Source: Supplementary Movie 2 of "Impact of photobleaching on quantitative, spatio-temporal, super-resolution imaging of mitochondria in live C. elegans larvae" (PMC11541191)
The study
The authors develop a way to film mitochondria at super-resolution in living C. elegans L1 larvae, held without drugs between a 10% agarose pad and a coverglass with 0.1 µm polystyrene nanobeads. Their test case is the division of the QL.p neuroblast, whose daughters are QL.pa and QL.pp.

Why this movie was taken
It checks how the immobilisation performs over a whole timeseries. The larva carries the transgene bcIs153: magenta is mCherry on the plasma membrane (myristoylated) and on chromatin (his-24); cyan is GFP in the mitochondrial matrix. Single panel, Airyscan confocal; z-stacks were taken, but how they are displayed here is not stated (probably projections). Labels name QL.p, QL.aa and QL.ap at the start and QL.pa and QL.pp at the end; a dashed line marks anterior (A) to posterior (P). The field centre was not changed during recording. One image every 30 s; the printed clock runs from -7:00 to +17:00 min (its zero point is not stated). Scale bar 2 µm.

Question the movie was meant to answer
Does the position of QL.p in the field (XY) change during the recording, and if so, how?

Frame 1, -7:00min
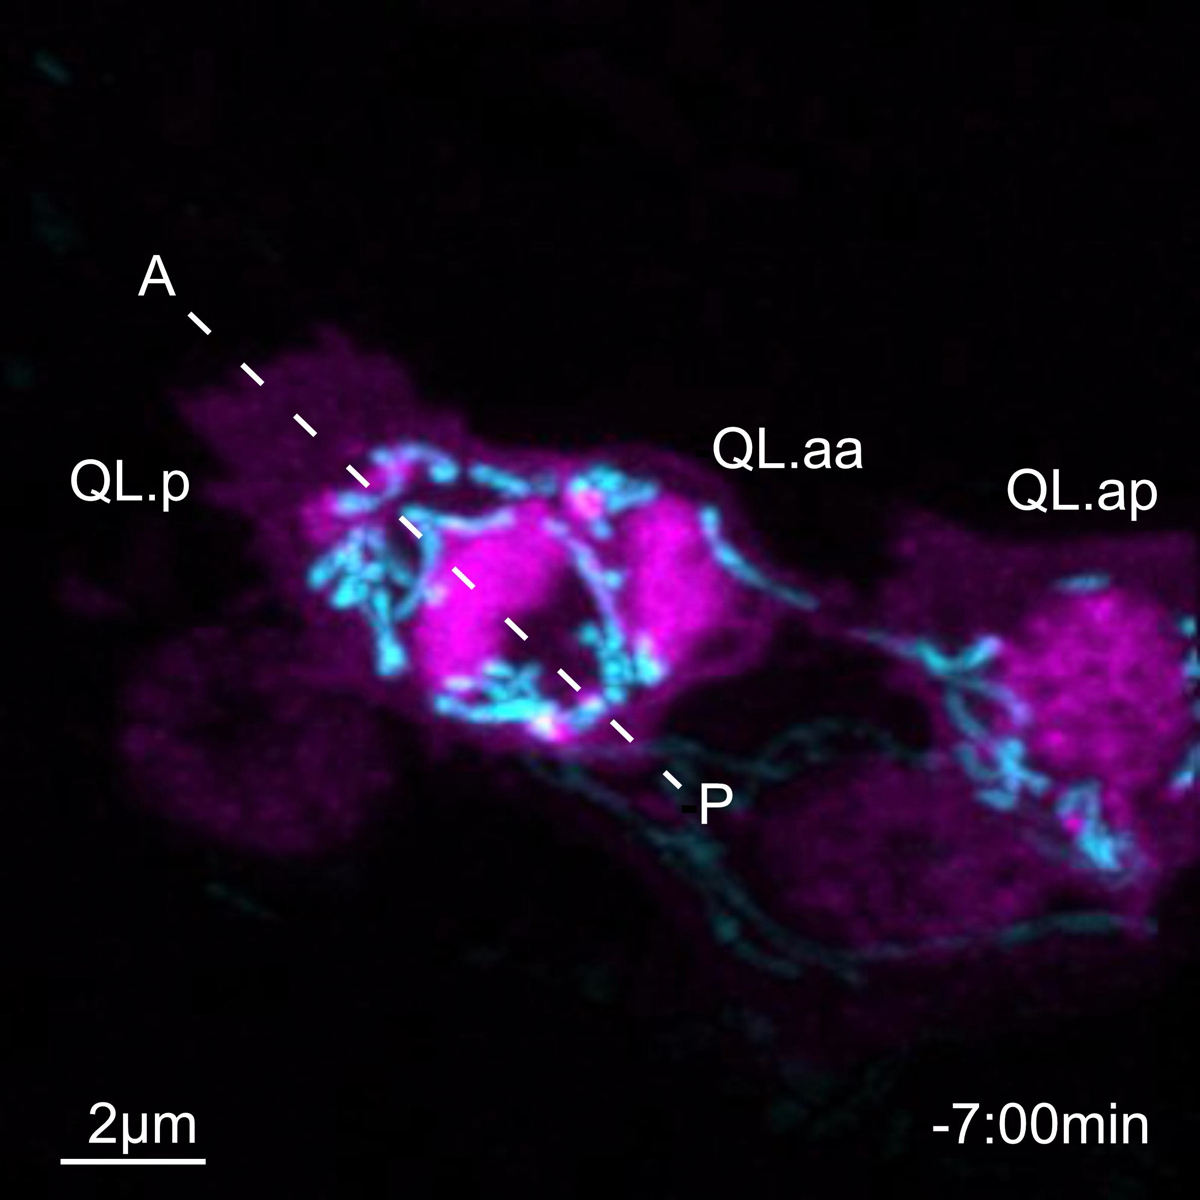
QL.p is one of the L1 larva's migratory Q-lineage neuroblasts. In the known lineage it divides asymmetrically along the anterior–posterior axis: the larger QL.pa survives and yields the neurons PVM and SDQL, while the smaller QL.pp dies by apoptosis. QL.aa is likewise known to be fated to die, and QL.ap to become the neuron PQR. Myristoylated mCherry outlines the cells, HIS-24::mCherry reports chromatin, and matrix GFP shows mitochondria.

QL.p already appears to be in mitosis, probably prometaphase or metaphase: its chromatin forms a dense, thick band lying across the anterior–posterior axis, and no daughter membrane is visible yet. The mitochondria ring this chromatin and sit at both ends of the cell, with a gap posterior to the band that the unlabelled spindle probably occupies. QL.ap's larger, speckled nucleus looks like interphase, whereas QL.aa's is small and uniformly dense. A broad, thin sheet with a ragged edge, probably a lamellipodium of QL.p, extends anteriorly. The fainter cells nearby are probably epidermal.

The live larva is held only by friction between agarose, beads and glass, so muscle activity or slippage could shift it. This frame sets the starting position of QL.p. If QL.ap and the epidermal cells later move with it, the whole animal drifted; if QL.p moves alone, the cell itself moved.

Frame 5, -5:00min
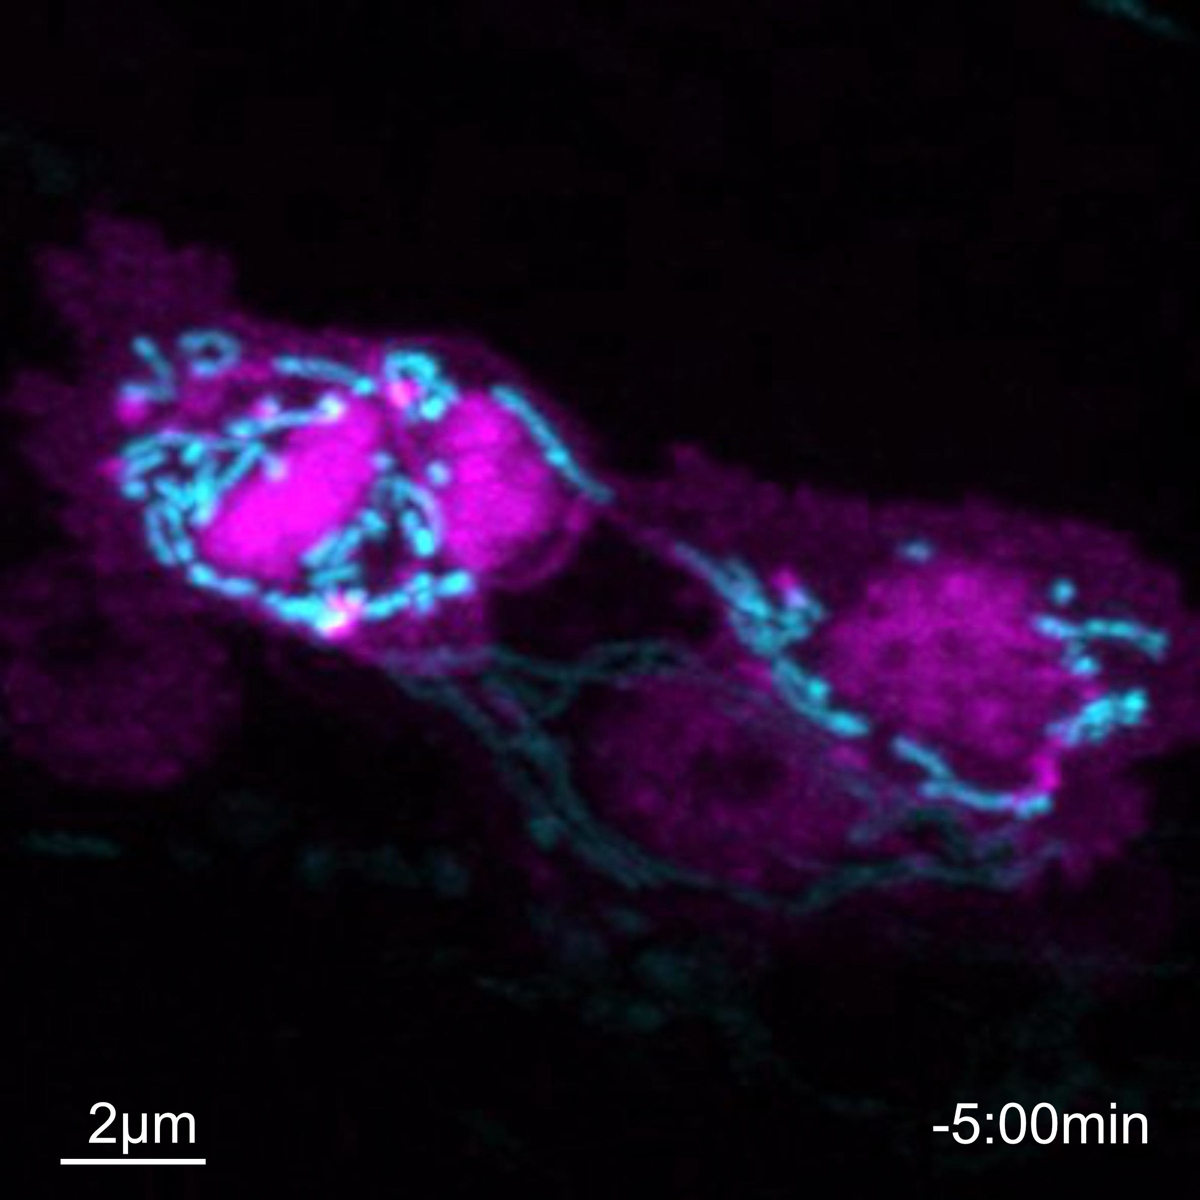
The larva slipped as a whole, carrying QL.p roughly 3 µm, mainly anteriorly. QL.p first edged about 0.7 µm posteriorly and came back, then made nearly all of the shift in the last 30 s. QL.aa, QL.ap and the epidermal nuclei follow the same steps by similar amounts, so this is body movement rather than migration of QL.p. A brief muscle contraction is a likely cause, though sudden slip between agarose and glass would look similar.

Within the displaced animal, QL.p's division machinery seems undisturbed. Its chromatin remains one compact, unsplit band across the axis, which favours metaphase, with sister chromatids presumably still held together. Short matrix-GFP rods now occupy part of the posterior gap, so mitochondria may be moving in around the spindle, although a small focal shift could also reveal them. The anterior sheet changes from fingers to a transient loop and then lobes, probably through actin-driven ruffling: the cell stays protrusive during mitosis.

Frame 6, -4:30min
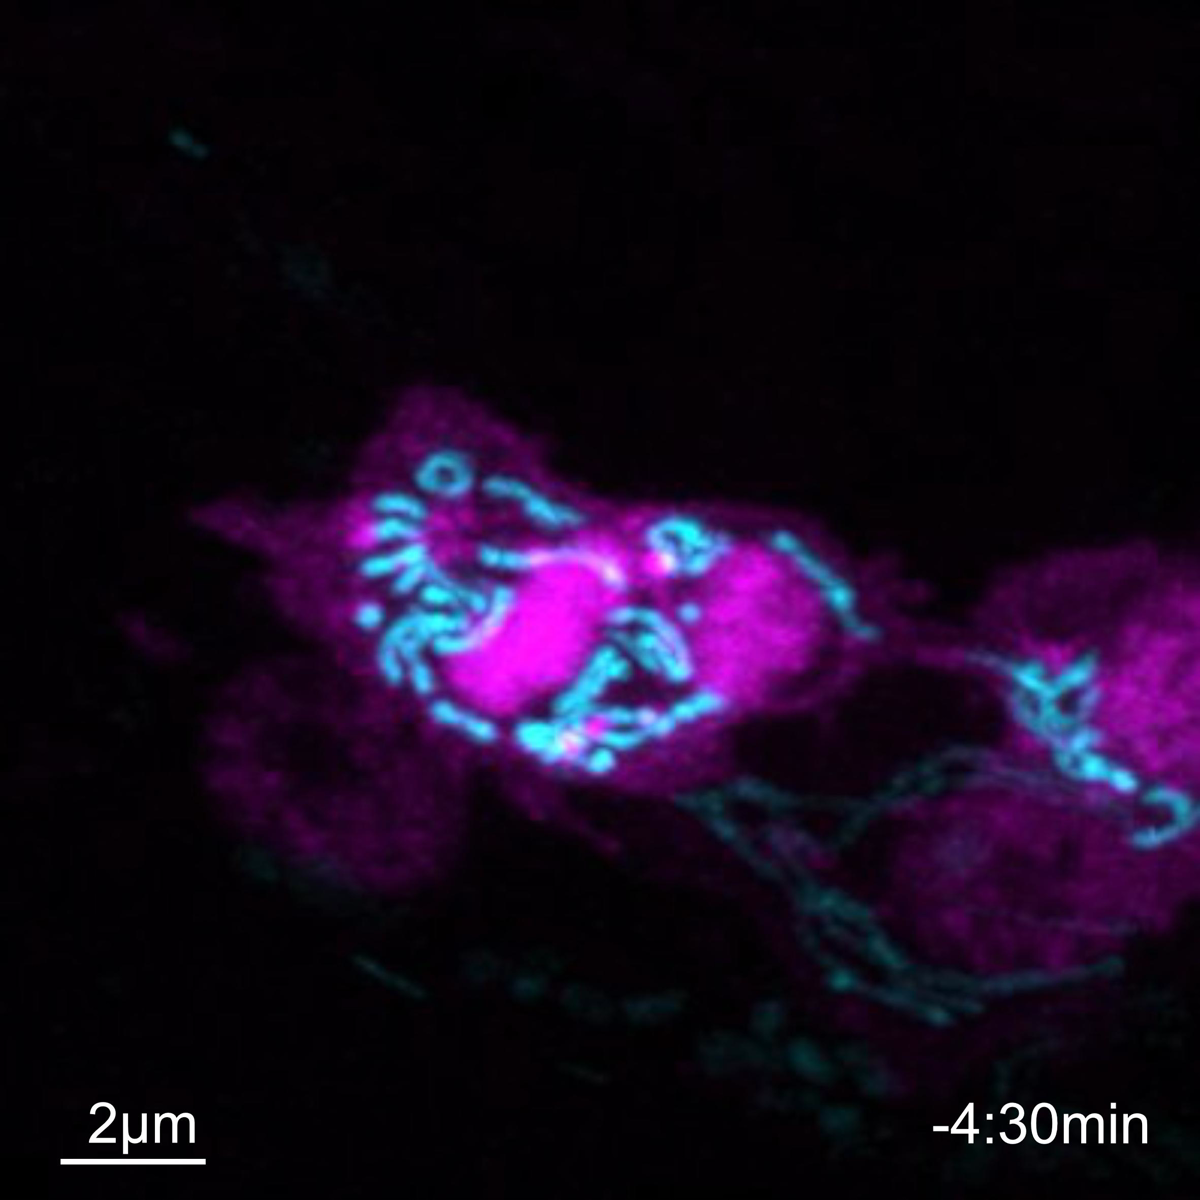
The larva swung back: QL.p travelled about 4 µm in 30 s, mostly posteriorly, roughly reversing the previous anterior slip and perhaps overshooting it. QL.aa and the neighbouring epidermal nuclei moved the same way by about 3–4 µm, and QL.ap was carried partly out of the field, so this is again whole-body movement, far too fast and too widely shared to be migration of QL.p. The reversal favours muscle contraction followed by relaxation over steady slippage, though elastic recoil of the agarose could also contribute.

QL.p's chromatin remains one compact band across its axis, so anaphase has not visibly begun. Matrix-GFP rods persist in the former posterior gap despite the jolt, which supports mitochondria really having entered there. Anteriorly, short mitochondria now fan out, one lies curved against the chromatin, and a former open loop appears as a closed ring; local bending or a change in viewing depth could explain this. The anterior sheet has been remodelled into a broad lobe and a narrow point, so the cell is still protrusive.

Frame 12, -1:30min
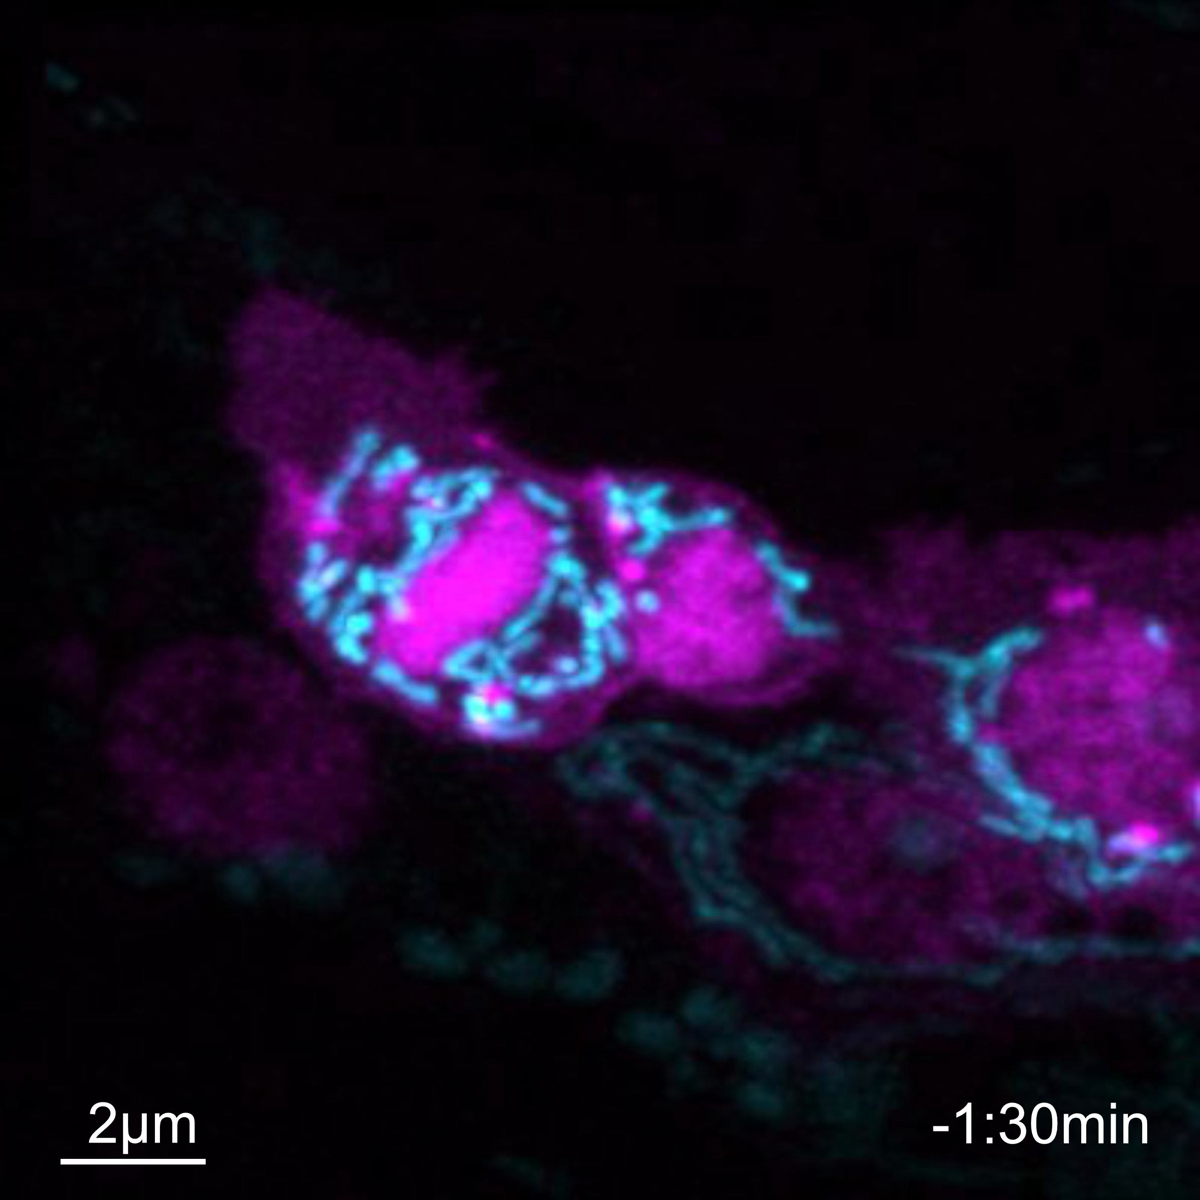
The larva keeps shifting, but more gently: QL.p slips about 1 µm posteriorly, pauses, drifts about 2.5 µm anteriorly over 90 s, then rebounds about 0.5 µm. The epidermal nucleus beside it follows the same path, so this is still body movement, perhaps weak muscle activity or settling against the agarose. The net shift is only about 1 µm anterior.

QL.p is probably still in metaphase, with one unsplit chromatin band. Mitochondria now outline a hollow posterior to it and, less clearly, one anterior to it, as expected if a bipolar spindle excludes them. The posterior rods thus seem to line the spindle region more than fill it. The anterior mitochondrial ring opened into hooks and was lost among short segments, through fission or reorientation.

QL.p's posterior border has rounded and separated more clearly from QL.aa, consistent with mitotic cortical tension. Its anterior sheet bristled with spikes around -3:00, then extended as one smoother lobe, probably through renewed branched-actin growth.

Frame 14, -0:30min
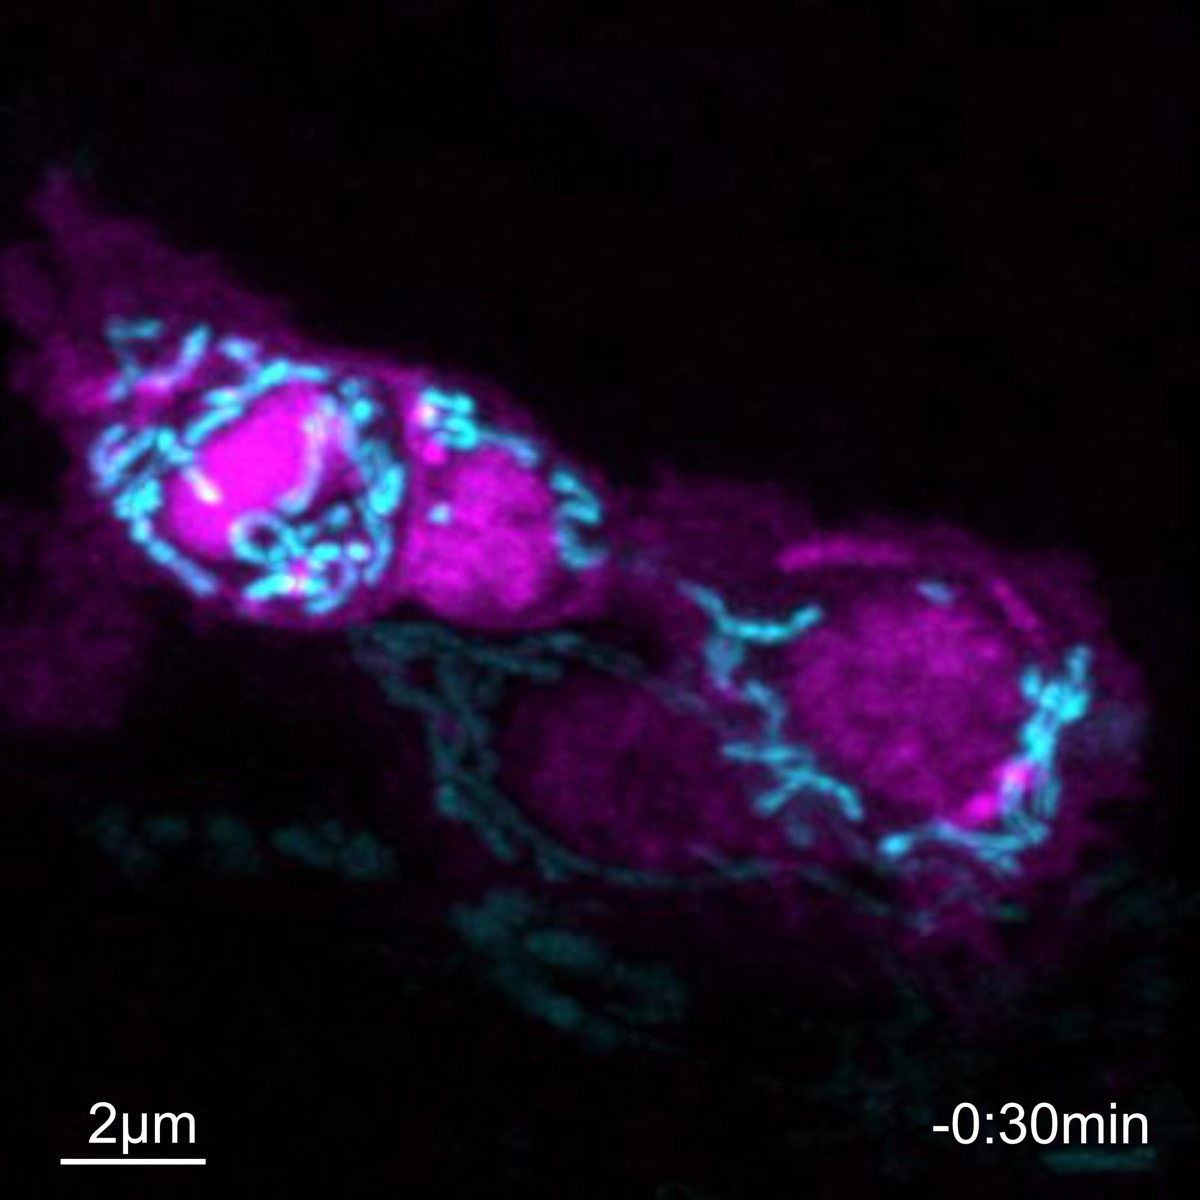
The larva slips anteriorly again and takes QL.p with it, about 0.7 µm in the first 30 s and then about 2.6 µm in the next. QL.aa and the epidermal nucleus beneath it travel similar distances and QL.ap somewhat less, so the tissue probably bent or turned slightly as it slid. This burst weakens the earlier idea that the animal was settling; intermittent muscle contraction fits better, although stick-slip against the agarose remains possible.

QL.p still has one chromatin mass, with no resolved sister sets and no furrow, so anaphase is not evident. The mass now looks slightly broader, probably because the jolt changed its tilt or depth. That could also explain why a curved mitochondrion overlies its posterior face, a small matrix-GFP ring appears beside it, and the posterior hollow is harder to see; active mitochondrial remodelling cannot be excluded. The anterior sheet loses its smooth margin, becoming ragged and then pointed, consistent with continued actin-driven protrusion, though its edge now meets the field limit.

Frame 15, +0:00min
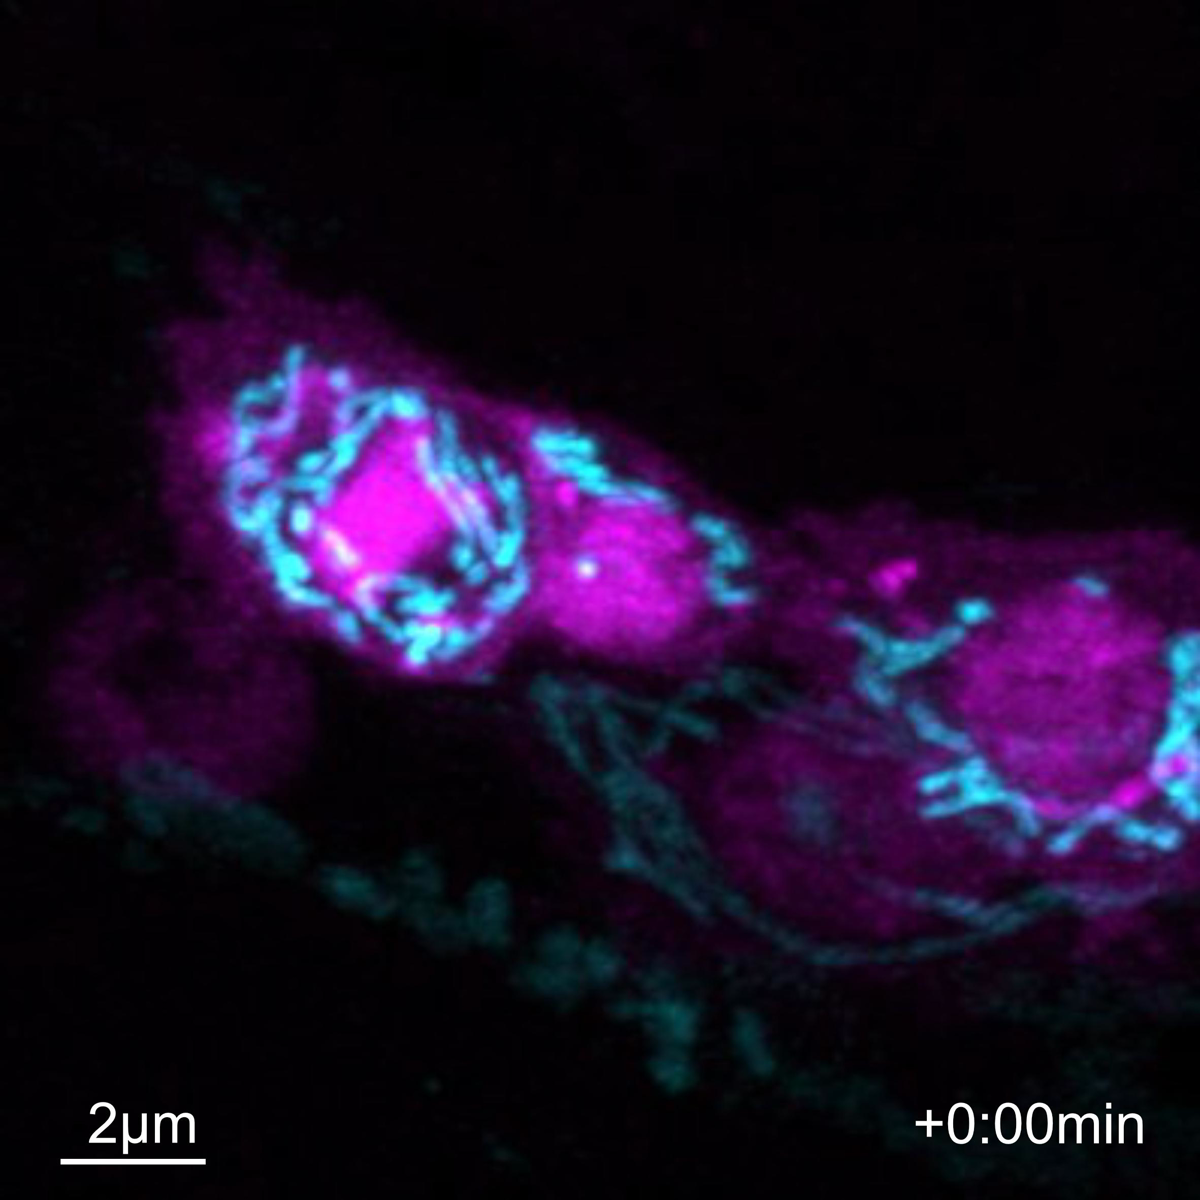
QL.p is just entering anaphase at clock zero. Its chromatin widens along the spindle axis from about 1.2 to 1.6 µm, and one end of the band forks into two HIS-24::mCherry arms roughly 1.2 µm apart, while the rest is still joined. Separase has presumably begun cutting cohesin, with the sisters parting first at one edge of the plate. Tilt alone would broaden the band but would hardly split one end of it. No furrow is visible. Clock zero therefore probably marks anaphase onset.

Nearly parallel mitochondria lie along QL.p's posterior face where a single curved one lay before, and the small matrix-GFP ring now looks like an open arc. The anterior mitochondria also appear bunched; remodelling or a changed view could do this. The anterior sheet persists as a broad, ragged lobe, so QL.p has not withdrawn its protrusion.

The larva rebounds posteriorly, carrying QL.p back about 2 µm in 30 s and undoing roughly 60% of the slip since -1:30. QL.aa and QL.ap travel a similar distance, and the epidermal nucleus beneath them somewhat farther. The Q-lineage row also turns slightly, so the tissue rotates or bends as well. Repeated forward and return movements favour intermittent muscle contraction and relaxation, with elastic recoil of the agarose still possible.

